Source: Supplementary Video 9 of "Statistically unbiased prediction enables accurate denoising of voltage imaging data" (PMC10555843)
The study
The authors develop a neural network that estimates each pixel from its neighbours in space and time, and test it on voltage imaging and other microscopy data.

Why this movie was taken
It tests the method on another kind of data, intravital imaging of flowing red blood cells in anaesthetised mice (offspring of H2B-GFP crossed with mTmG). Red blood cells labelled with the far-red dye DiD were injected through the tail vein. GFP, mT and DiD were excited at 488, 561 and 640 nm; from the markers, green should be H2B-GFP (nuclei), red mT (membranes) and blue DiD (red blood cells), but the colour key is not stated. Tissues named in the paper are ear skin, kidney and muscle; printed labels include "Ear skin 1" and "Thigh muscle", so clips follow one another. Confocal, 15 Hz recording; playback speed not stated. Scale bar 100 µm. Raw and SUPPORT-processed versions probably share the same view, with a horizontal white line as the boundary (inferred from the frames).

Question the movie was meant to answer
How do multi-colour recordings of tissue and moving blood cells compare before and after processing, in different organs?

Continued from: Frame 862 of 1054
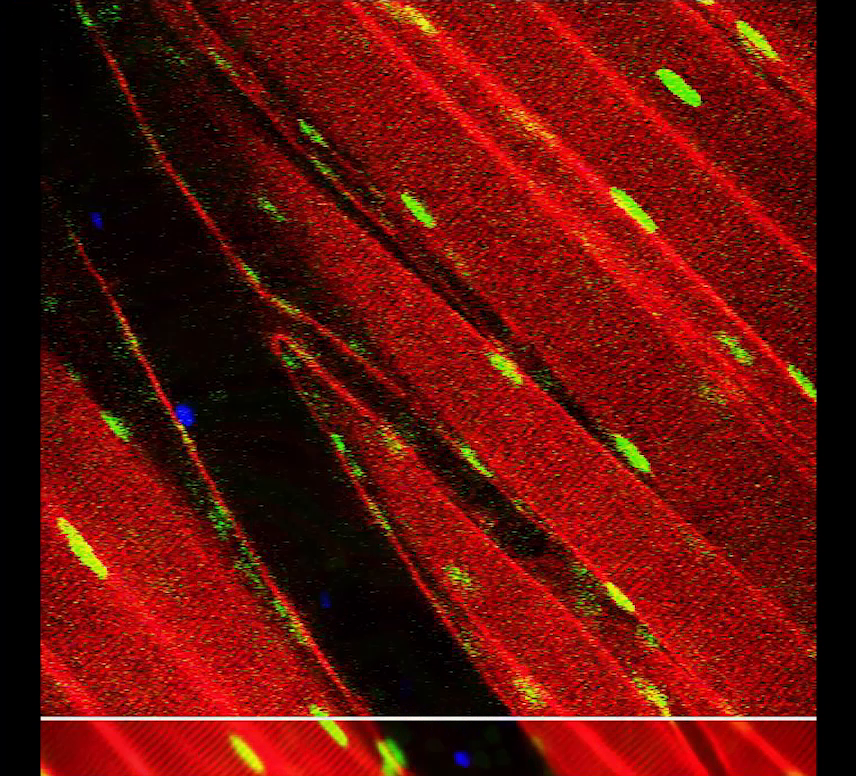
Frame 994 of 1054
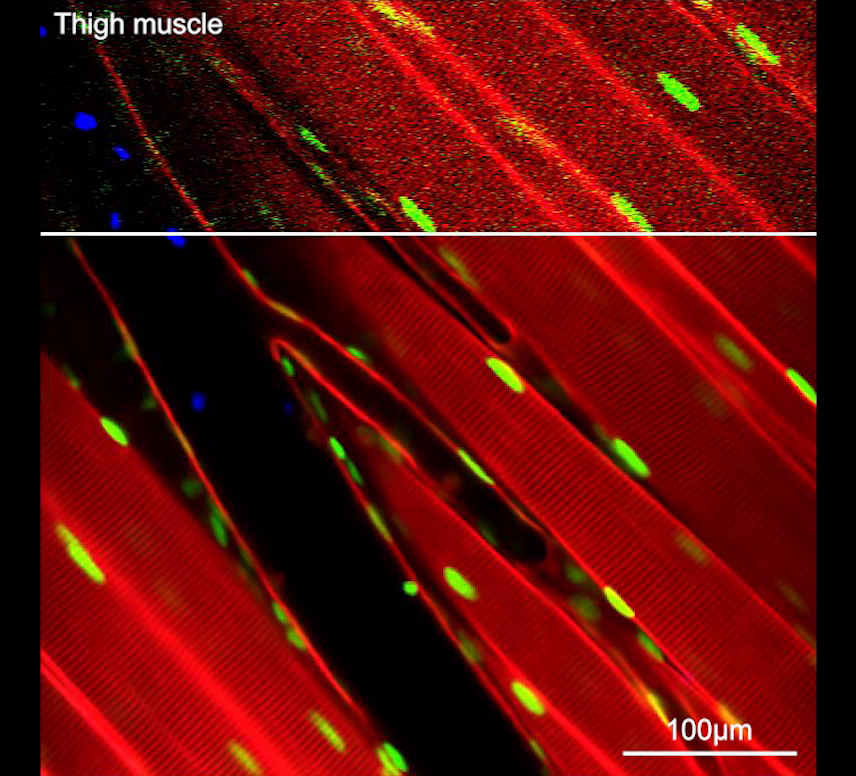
The narrow limb of the fork drains into the wide vessel, so the wide vessel is probably a collecting venule. Midway through the interval, a DiD-labelled red cell runs up the limb at about 0.25 mm/s, if the recorded 15 Hz images are shown one after another, then passes the fork tip and joins the trunk beside its near wall. Tracers in the wide vessel vary from none or one to clusters.

A round H2B-GFP nucleus about 9–10 µm across appears on the luminal side of the wall toward the end. It is rounder than the flattened wall nuclei and lacks DiD, so it is probably a leukocyte. At first it creeps at about 30 µm/s, close to the 57 µm/s reported for rolling neutrophils in healthy mouse ear venules [PMC7700516]. It then lets go and moves along the wall at about 0.4 mm/s, slower than red cells and a fainter nucleus carried farther from the wall at about 0.8 mm/s. That suits rolling followed by release. Since the earlier large DiD object showed no such nucleus, my leukocyte suggestion for it weakens.

The muscle shifts briefly through focus about every 47 frames, near 2 s on that timing, probably with breathing. Processing reveals cross-striping through most fibres, supporting regularly spaced T-tubules. Two side channels end bluntly, probably where they leave the focal plane.

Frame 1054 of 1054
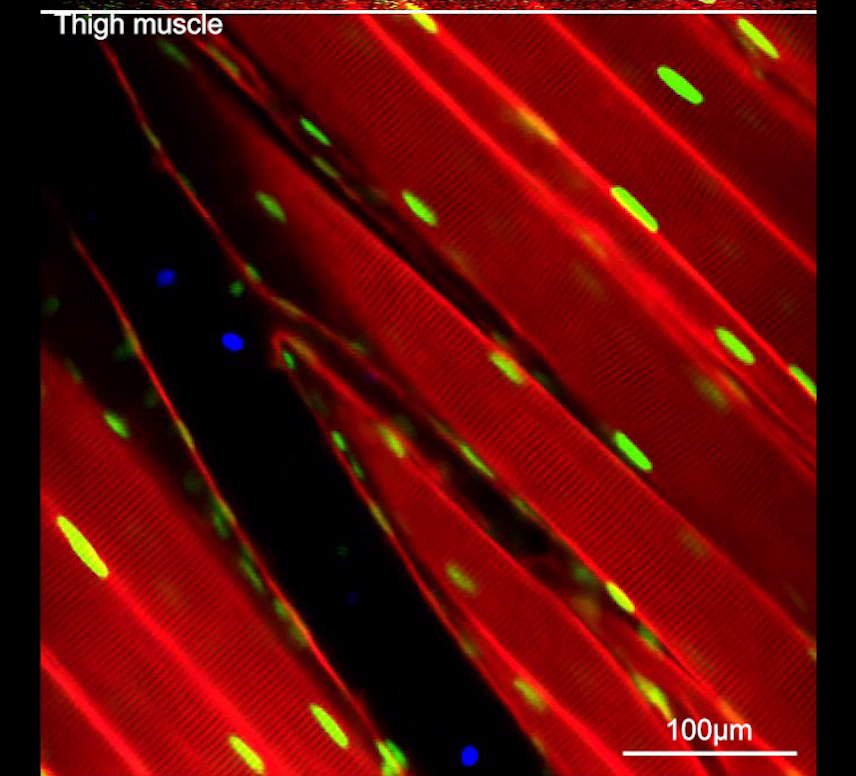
A probable leukocyte comes to rest at the fork tip and then leaves. The round H2B-GFP nucleus seen rolling along the wall slows from about 0.4 to 0.2 mm/s, if the recorded 15 Hz images are shown one after another, and stops where the limb and trunk streams meet. It stays within a few micrometres for about 38 frames, roughly 1.6 s, while DiD-labelled red cells pass on both sides. Its dimming there suggests that it turns or drifts partly out of focus. It then moves off downstream, about 30 µm in the last 8 frames. One unbroken track supports a single cell. The pause is far shorter than the 30 s often required to call a leukocyte adherent [PMC7700516], so brief arrest by weak bonds, or simply slow flow at the dividing tip, could explain it.

Red cells again drain from the narrow limb. One is followed from deep in the limb to its mouth and then downstream along the trunk's near wall, and another enters the limb later, which supports the collecting-venule reading.

The tissue twice shifts through focus at the earlier spacing, probably from breathing. The blunt-ended side channel then extends as a dark seam, supporting its exit from the focal plane. The cell's departure coincides with the second shift, which may have brought it back into focus.

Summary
Blood carries sparse DiD-labelled red cells past tissue that mT and H2B-GFP outline, assuming the expected marker assignment. Speeds assume that the recorded 15 Hz images follow one another, about 15 per 24 movie frames, which the spacing of steady cell steps supports. In ear skin (1–217), two wide vessels carry blood in opposite directions at roughly 1–2 mm/s, and a side branch probably leads away from one, as in an arteriole–venule pair. In a second ear field (about 217–427), capillaries run around a rounded body, probably lipid-filled cells, and one large labelled object passes from capillary to wider vessel to side loop at about 45–130 µm/s. In kidney (about 427–844, two fields), red cells move through narrow channels between tubules, probably peritubular capillaries. In thigh muscle (about 844–1054), a wide vessel runs along striated fibres and a side limb drains into it, so it is probably a collecting venule. Every field shifts briefly and regularly through focus, about every 1.2 s in ear and first kidney, 1.5 s in the second kidney and 2 s in muscle, most likely with breathing. In kidney this makes tubule lumens seem to open and close. Changes of tissue are dissolves between recordings, not remodelling.

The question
The movie answers this partly. In every organ, processed tissue is easier to read: separate nuclei and thin mT walls in ear skin (1 against 133–217, and both versions in 349), brush-border bands in kidney (637 against 784–844), and cross-striping in muscle (862–1054). Vessels and fibres continue across the boundary, as in 349, so gross anatomy is preserved. Moving DiD cells remain discrete and about as bright and large after processing (349, 844, 1054), but they were already bright in raw views (1), so they gain less. Because the boundary sweeps, the same cell is not shown both ways at once. Without a low-noise reference, the fidelity of fine detail and fast cells remains unproven.

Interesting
1. A round H2B-GFP nucleus creeps along the muscle vessel's wall, speeds up, rests about 1.6 s at the fork while red cells pass, and leaves (975–1054). It could be a leukocyte rolling and briefly arresting. Confidence is high that one cell was tracked, moderate that it is a leukocyte. Injected anti-CD45 or anti-Ly6G would identify it, with P-selectin blockade testing rolling.

2. A DiD object about 14 µm across moves slowly through ear microvessels (227–411), larger than the 8–10 µm typical of labelled cells elsewhere in the movie. It could be a red-cell cluster, another dye-bearing cell or one blurred red cell. Confidence is high that it is one traveller, low in its identity. Ter119, CD41 and CD45 labels with faster local scans would separate these.

3. Proximal-like tubules in the second kidney field show dark, nucleus-sized gaps, while some in the first hold dim nuclei; cells between tubules and in thin-walled segments have bright H2B-GFP nuclei in both (541–601, 773–811). Reporter expression may differ by cell type and segment, or depth and autofluorescence may hide the signal. Confidence is moderate in the pattern, low in the cause. Sections stained with DAPI, anti-GFP and a proximal marker such as LTL would test it.

